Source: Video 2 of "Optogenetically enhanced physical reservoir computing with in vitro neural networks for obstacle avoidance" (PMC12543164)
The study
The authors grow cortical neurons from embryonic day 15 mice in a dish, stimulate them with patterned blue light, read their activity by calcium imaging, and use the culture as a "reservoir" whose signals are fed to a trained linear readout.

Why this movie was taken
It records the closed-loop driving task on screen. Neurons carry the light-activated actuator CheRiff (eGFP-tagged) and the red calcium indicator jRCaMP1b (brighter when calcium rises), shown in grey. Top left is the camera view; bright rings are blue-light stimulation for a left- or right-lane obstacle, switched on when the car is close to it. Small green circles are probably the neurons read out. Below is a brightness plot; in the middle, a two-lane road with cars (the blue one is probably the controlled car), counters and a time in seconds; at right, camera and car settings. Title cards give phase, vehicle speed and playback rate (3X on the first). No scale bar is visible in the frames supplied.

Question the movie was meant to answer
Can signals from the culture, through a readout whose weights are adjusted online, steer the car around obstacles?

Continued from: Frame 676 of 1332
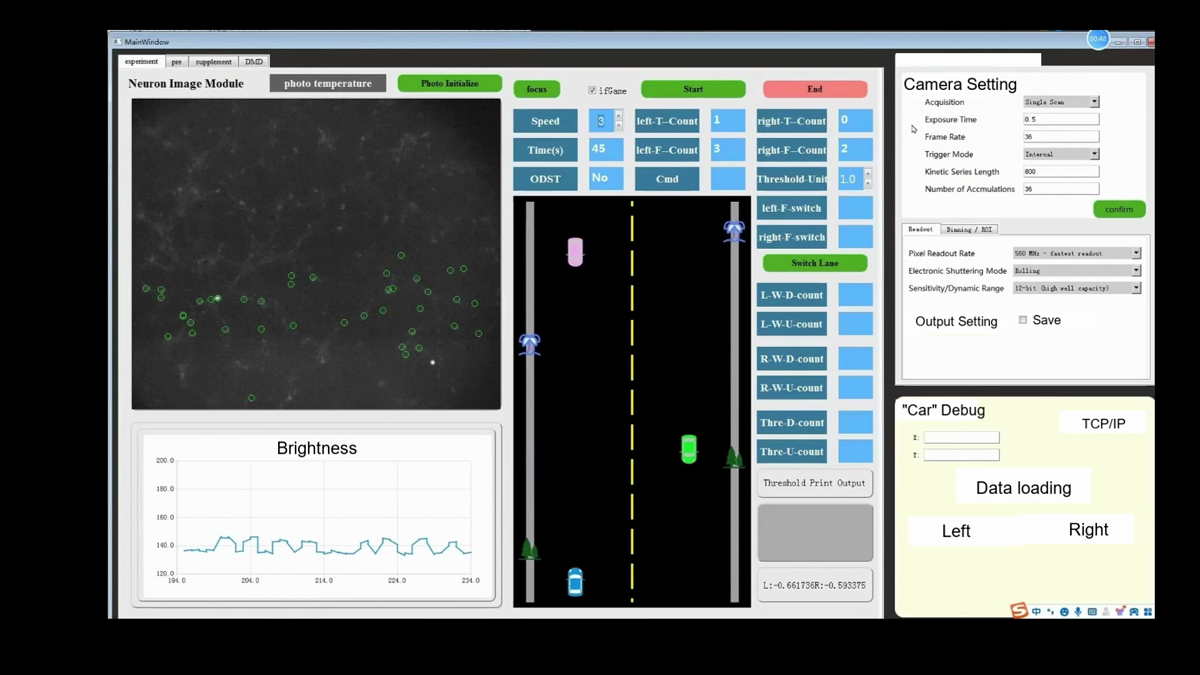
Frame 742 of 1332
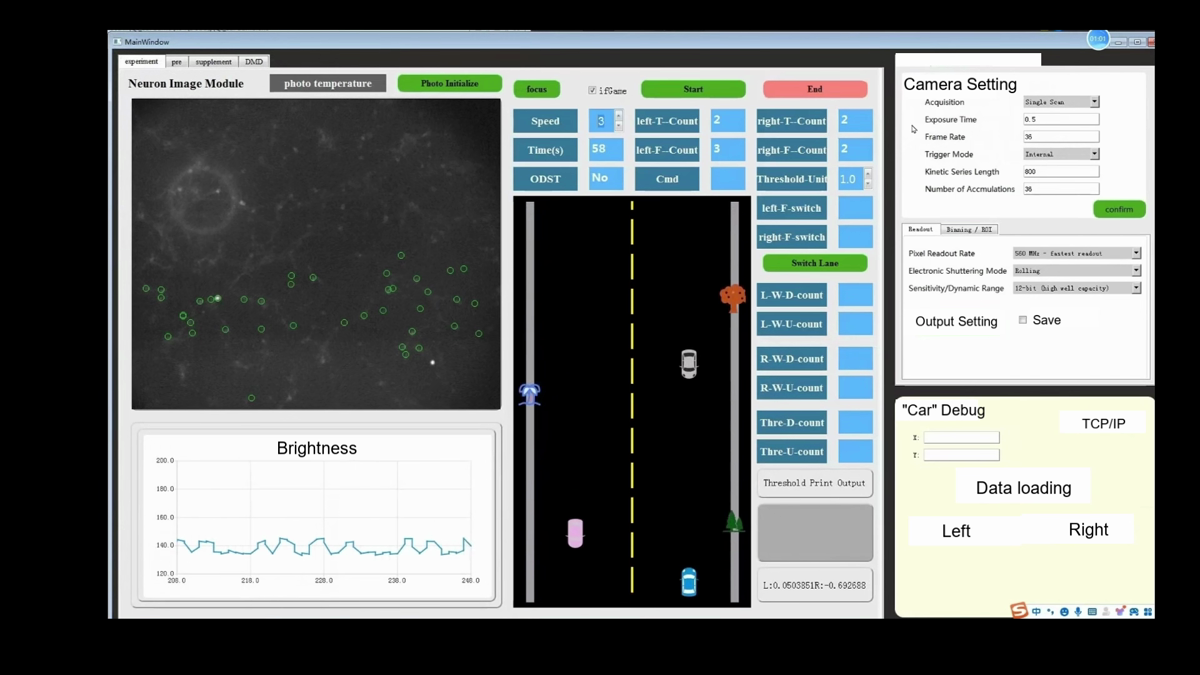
The culture is now run through a readout that gives clearly different outputs for the two patterns, and the car follows them. With the left-lane territory lit, L rises to 0.05 against R at -0.69, a gap roughly ten times that seen before stimulation. The car stays left to clear a right-lane obstacle, then moves right, left and right again as obstacles approach, each time as the matching output passes zero. Left-T reaches two and right-T two, with no new failures, so fine-tuned weights are probably separating the inputs better, although this is only a handful of trials.

Lit neurons probably fire as CheRiff opens, and the light ends soon after the car changes lane, so the car's own move cuts short the drive to the neurons. The brightness trace still peaks near 145 and returns to about 135, but it follows the ring closely and is poor evidence about calcium. Circled cells outside the rings do not brighten measurably. Weak synaptic input could still reach the readout, but so could scattered light.

A ring is visible while ODST reads "No", so that box was not valid evidence of undriven CheRiff.

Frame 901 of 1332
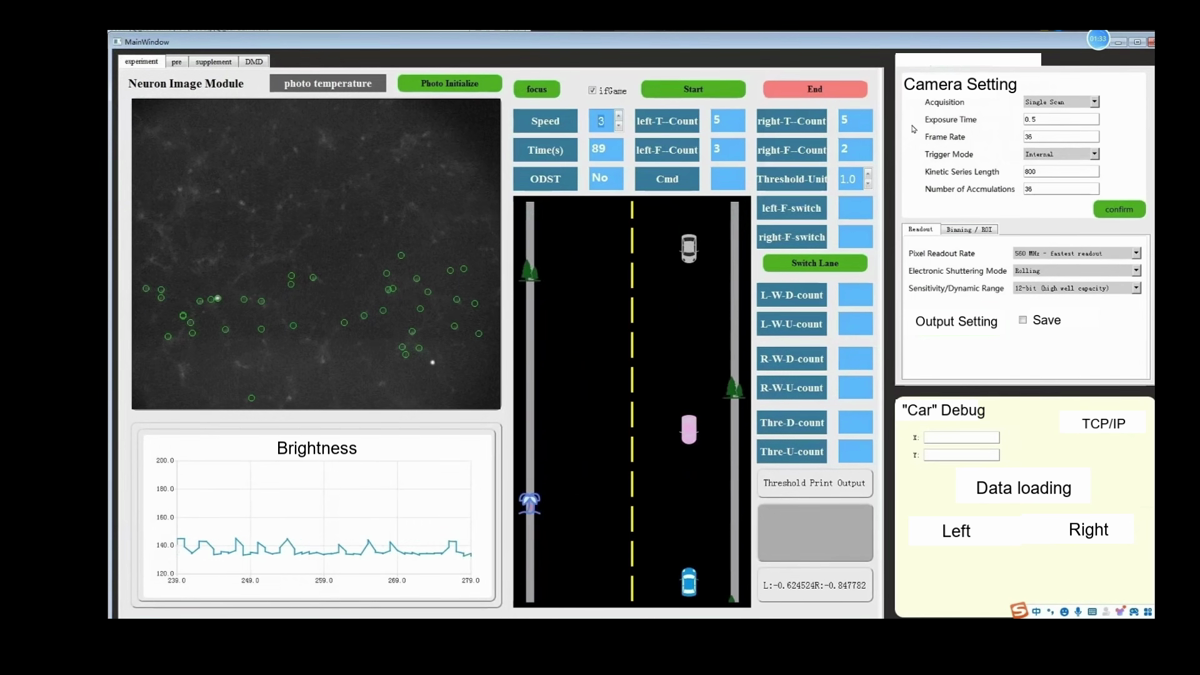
The culture and its tuned readout keep separating the two territories: over about 31 s the car alternates lanes as obstacles approach, and left-T and right-T both rise from two to five with no new failures. Six scored successes in a row strengthen the case for useful tuning, though unchanged synapses with better readout weights would suffice.

Neurons inside the left territory respond with real calcium entry. They stay brighter than before the pulse after left light ends and fade over roughly 2–3 s, while right light does not raise them. That is longer than the half-second half-decay of jRCaMP1b reported in mouse cortex (PMC4846379), so calcium probably lingers or some firing continues. No comparable after-response can be measured in the right territory in this phase, and the circled cells stay flat with both patterns. The sagging pulses in the brightness trace come from points plotted on whole seconds and need not mean CheRiff desensitisation.

The network is now unstimulated, and L (-0.62) exceeds R (-0.85). Resting outputs swing by 0.1–0.3 in either direction within seconds, so this gap is probably noise rather than memory of the last left pulse. The next right-lane obstacle will test it.

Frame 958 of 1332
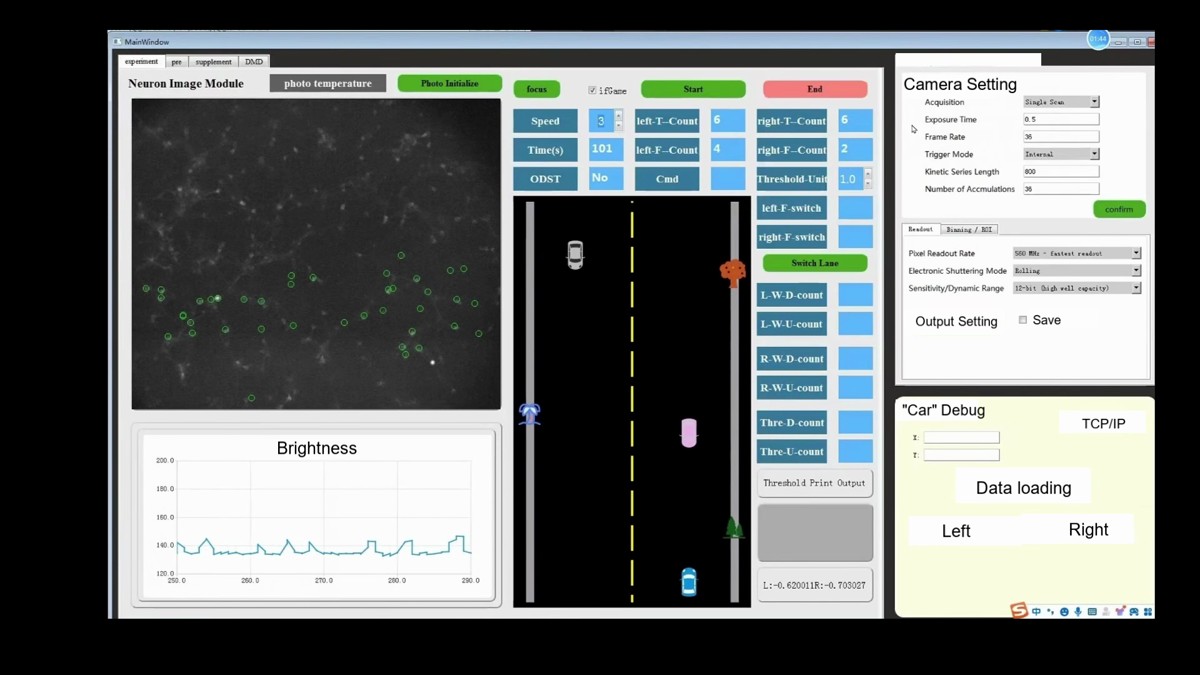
The culture fires a network-wide burst during the last left-territory pulse. Within about a second of the light coming on, neurons inside the ring and far outside it brighten together, and the circled cells roughly double their contrast while cell-free background stays level. The brightness outlasts the light and still holds about 60% of its rise roughly 2 s after the peak, so this is calcium, not glare. CheRiff probably tipped recurrent excitation over threshold; stimulation can evoke bursts resembling spontaneous ones in cortical cultures (PMC5567348). No earlier pulse in view did this, so a chance spontaneous burst is possible.

L reaches 0.25, above its usual 0.05–0.11 in this phase, and the car moves right, but late: right-T becomes six and left-F four, the first failure of fine-tuning. L then drops to -0.65 while the circled cells still keep about 80% of their rise. The readout therefore does not simply follow their calcium level; it may follow changes in it, or scattered light. The brightness trace behaves alike, stepping to 142 and 147 and returning near 135 with cells still bright.

Just before, right-territory light had moved the car left normally (left-T six), so the resting L lead did not block it.

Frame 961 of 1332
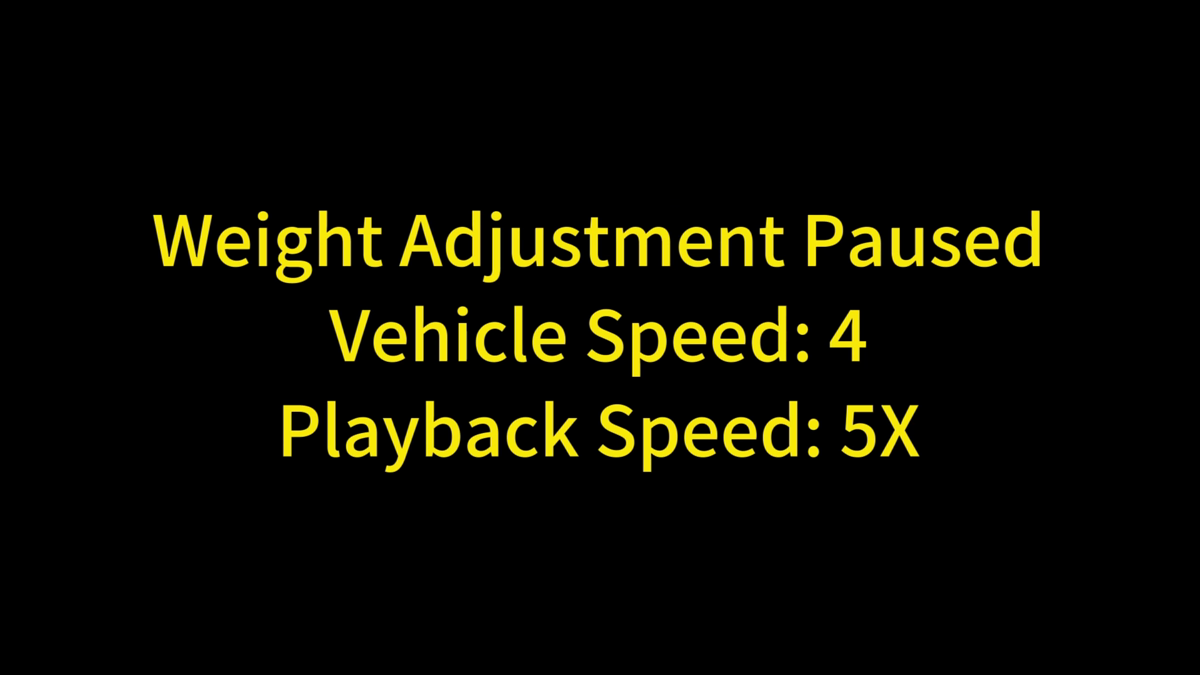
The neurons are out of view again, so nothing here shows their firing or calcium; what changes is the test they face. Fine-tuning ended with eleven new successes (five left, six right) against one left failure. With weight adjustment paused, the readout should no longer compensate if the culture's responses drift. The synapses are not frozen, however: excitability, short-term depression and spontaneous bursts can still vary.

This removes one ambiguity: if weights really stay fixed, shifts in resting L or R must come from neuronal activity, optical signal, noise or software processing rather than updates. Good driving would then suggest that the two patterns evoke repeatable, separable signals, though scattered light could still contribute.

Vehicle speed rises to 4. If obstacle spacing is unchanged, neurons would have about a quarter less time between encounters to clear calcium and recover CheRiff and synaptic vesicles, so residual activity is likelier to blur successive responses. Playback stays at 5X, so calcium timing can be compared directly with fine-tuning.

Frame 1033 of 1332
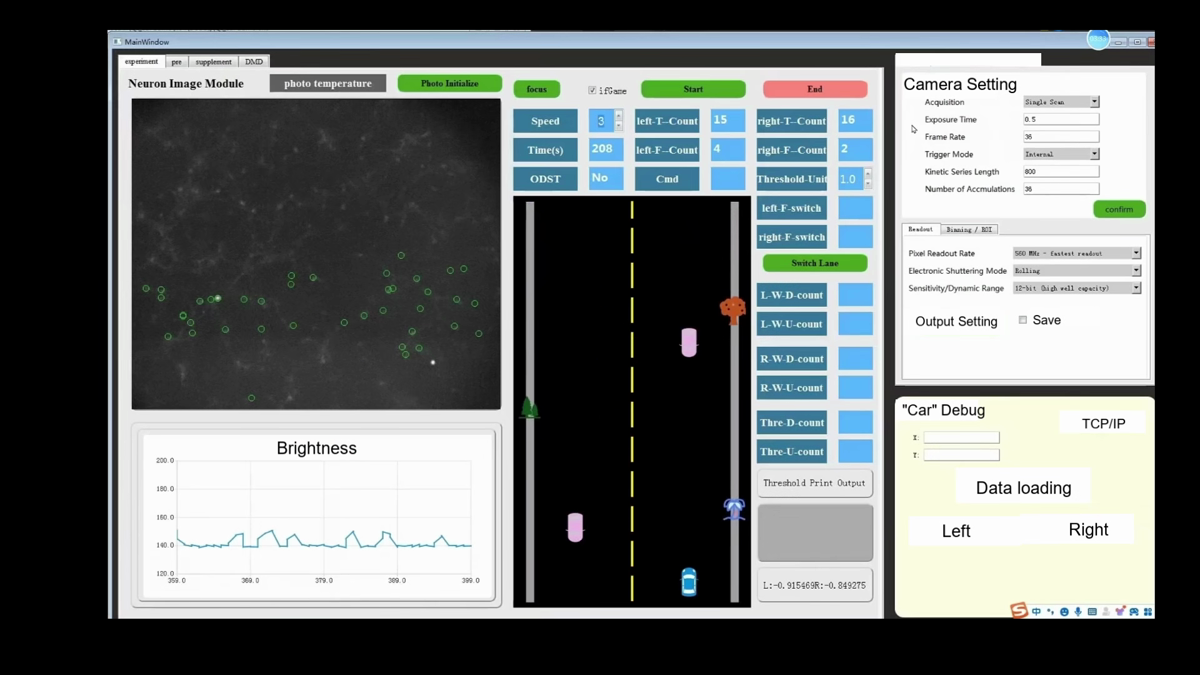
The culture is at rest between encounters, with no ring driving CheRiff and no field-wide brightening to suggest a network burst. Left-T and right-T now stand at 15 and 16 with failures unchanged, so 19 further successes accrued over about 107 s off screen. The card announced paused adjustment, and the authors' legend tallies fixed-weight trials in a way that fits these unseen ones being included. If so, fixed weights kept working despite any drift in the neurons, though the trials themselves cannot be inspected. The speed box still reads 3, so the shorter recovery I expected at speed 4 has not begun.

The brightness baseline is near 140, up from 135. Cell-free parts of the field have also brightened by several percent while the circled cells' contrast has not grown, so this is probably background light rather than resting calcium. The sloped pulses in the trace again reflect points plotted on whole seconds. Both outputs are lower (L -0.92, R -0.85), which could be a signal shift with the background or an unseen change in weights. As the car passes a left-lane obstacle, the right-lane one ahead is the next test.

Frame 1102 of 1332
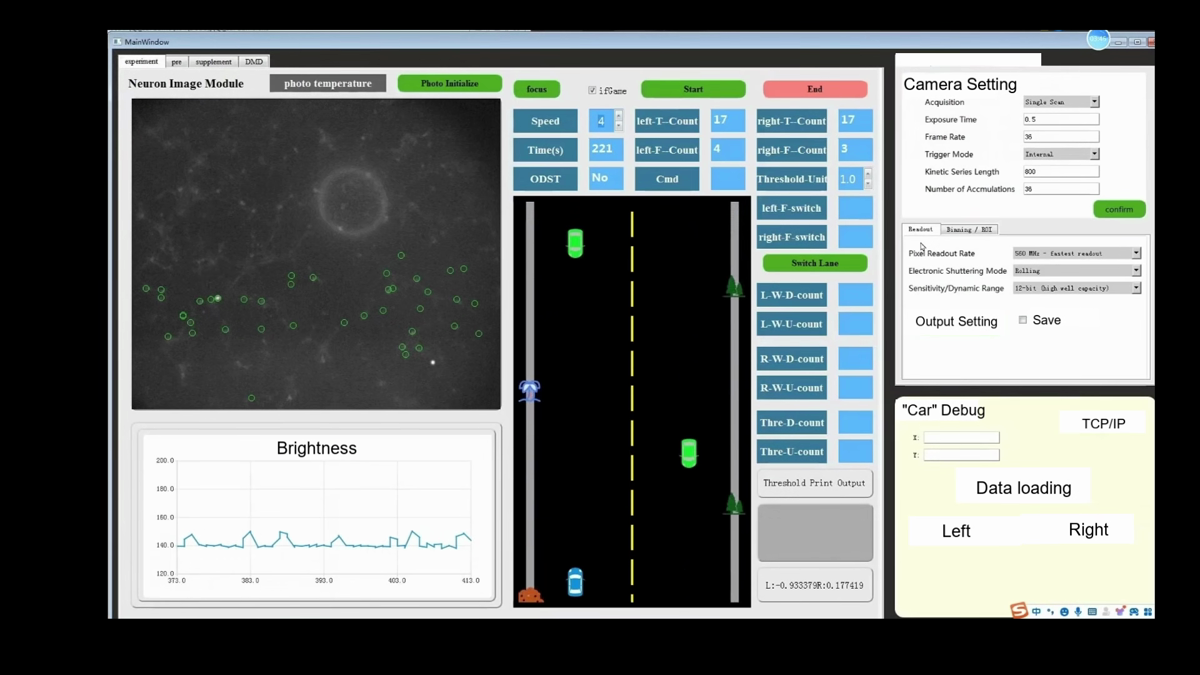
The culture's two territories now produce opposite outputs through the readout. With the left one lit, L reaches 0.38 against R near -0.97; about 7 s later, with the right one lit, R is about 0.2 against L near -0.9. This reversal is the clearest separation so far, with little carry-over from one pattern to the next.

The car moves left, right and left again, adding two left-T and one right-T. The last move is late: R is still -0.06 as the grey right-lane car reaches it, then passes zero, so the same encounter adds both a left-T and a right-F (now three). A weak or slow response from the right territory could explain this, since its lit neurons show little measurable calcium rise here, but a delay in the software is as possible. The speed box now reads 4, so shorter recovery might also contribute; one failure cannot show it.

The brightness trace peaks near 150 and returns to about 140, so the raised baseline is not climbing further. If weights are truly paused, the separation comes from stable signals rather than ongoing correction. With no measurable brightening in the circled cells, those signals may include scattered light.

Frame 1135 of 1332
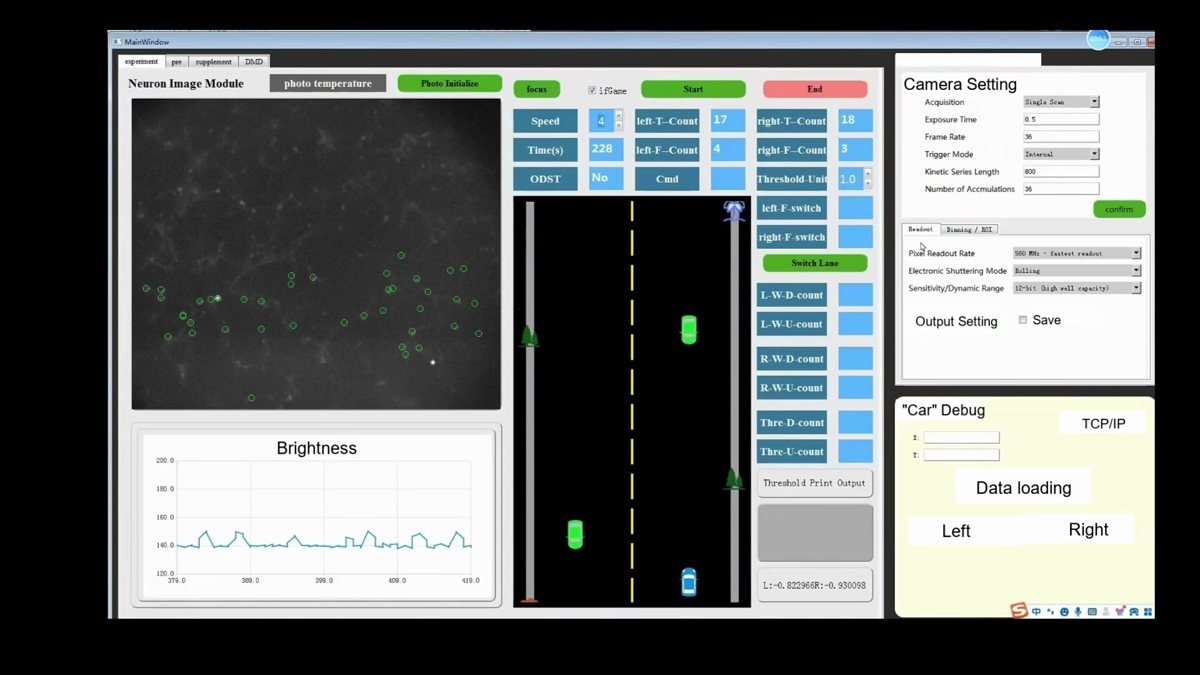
The culture's left territory again gives a strong, brief output. After the right ring goes off, R falls from 0.18 to roughly -0.8 within about a second and the two outputs lie close together, so little of that response carries over. Left-territory light then lifts L to about 0.28 against R near -0.9, and the car moves right. With the light off, L drops through about -0.4 to -0.82. CheRiff should close and the lit neurons should stop being driven once the move ends the light. The output falls faster than the afterglow of the left-territory neurons, which lasted 2–3 s in earlier trials, so it probably does not depend on their slow calcium.

The brightness trace still returns to about 140, with no rundown or network burst, and circled cells do not measurably brighten. If weights are paused, this success is another sign of repeatable signals, neuronal or optical.

Right-T rose to 18 with this rightward move for a left-lane obstacle, so the T counters tally correct moves by direction. The F counters seem instead to go by the obstacle's lane: the earlier right-F came as the right-lane grey car reached the player's car.

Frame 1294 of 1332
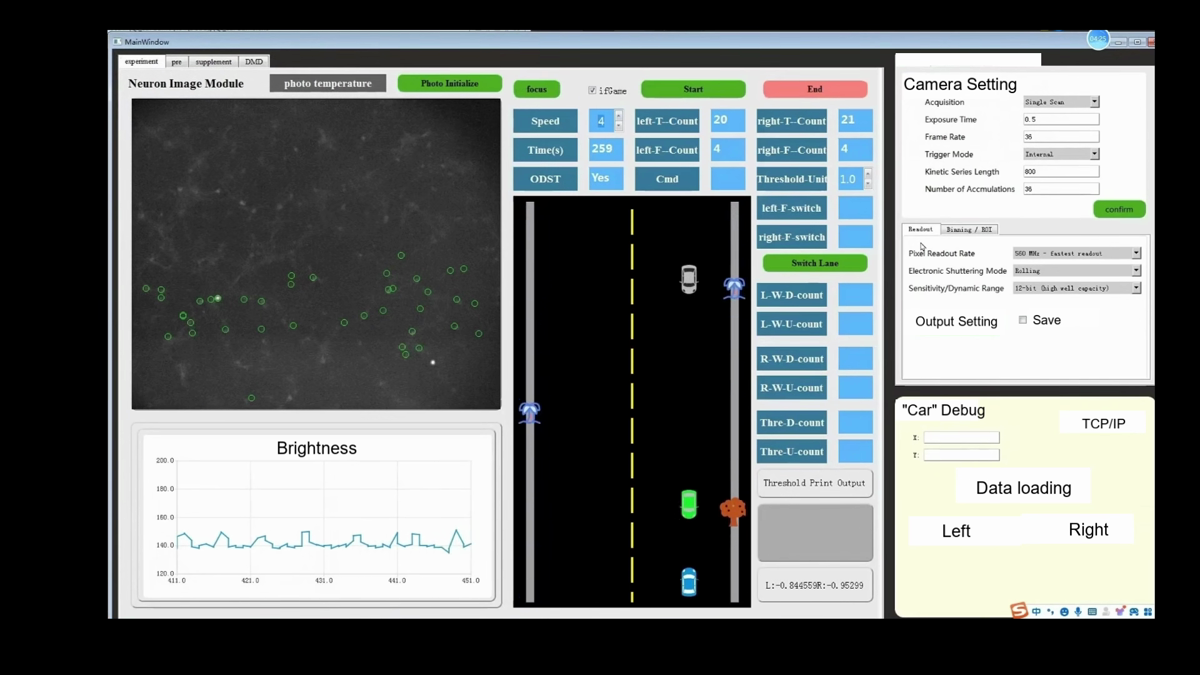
The culture keeps supplying usable, opposite signals for the two territories, with no obvious drift at rest. Over 31 s the car makes six lane changes, three each way, matching three new left-T and three new right-T, as expected if T counts go by direction of move.

Neurons inside the left territory still respond with calcium: they stay slightly brighter for about 2–3 s after left light ends and not after right light. The right territory's neurons and the circled cells show no such change. Resting outputs (L -0.84, R -0.95) fluctuate by 0.1–0.2 around levels like those 31 s ago, as expected if weights are paused. The brightness trace still peaks near 150 and returns to about 140, apart from one brief dip to about 135 that could be noise. There is no sign of a network burst.

Right-F rises to four as the car leaves the right lane late with a grey car upon it; the same move also earns a left-T. Both failures seen at speed 4 therefore belong to right-lane obstacles. Right-territory neurons may sometimes respond too weakly or late, but here the light itself began late, and two events prove little. ODST now reads "Yes" as an obstacle nears, with no ring yet visible.

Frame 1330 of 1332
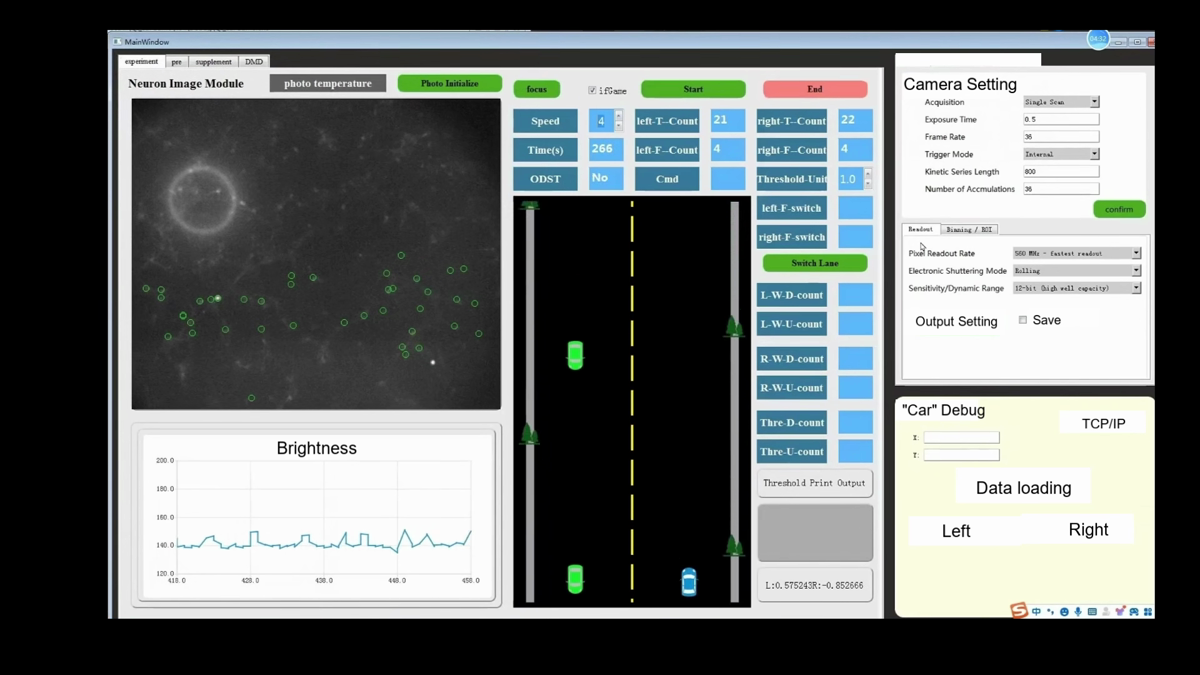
The culture ends the run with its two territories still driving opposite outputs. Over 7 s the car moves left, then right, and left-T and right-T each gain one with no new failure. With the left territory lit, L reaches 0.58 against R at -0.85, the largest L seen so far, so residual activity from the preceding left move has not blurred the response. If weights are paused, this is trial-to-trial variation in the signal, whether from neurons or light.

A few neurons inside the ring stand out, as expected if they load with calcium, though blue light exciting eGFP could add to this. Haze spreads beyond the ring toward the nearest circled cells, which themselves barely change, so scattered light remains a strong rival to synaptic spread. One whole-field blackout was a camera or display lapse, not neuronal silence.

Since the paused phase came into view, the car has made twelve scored lane changes, two of them too late and also counted as right-F. Ten clean moves suggest that the signals can guide the car with fixed weights. They do not show synaptic learning, and a readout control without neuronal responses would be needed to prove the neurons' contribution.

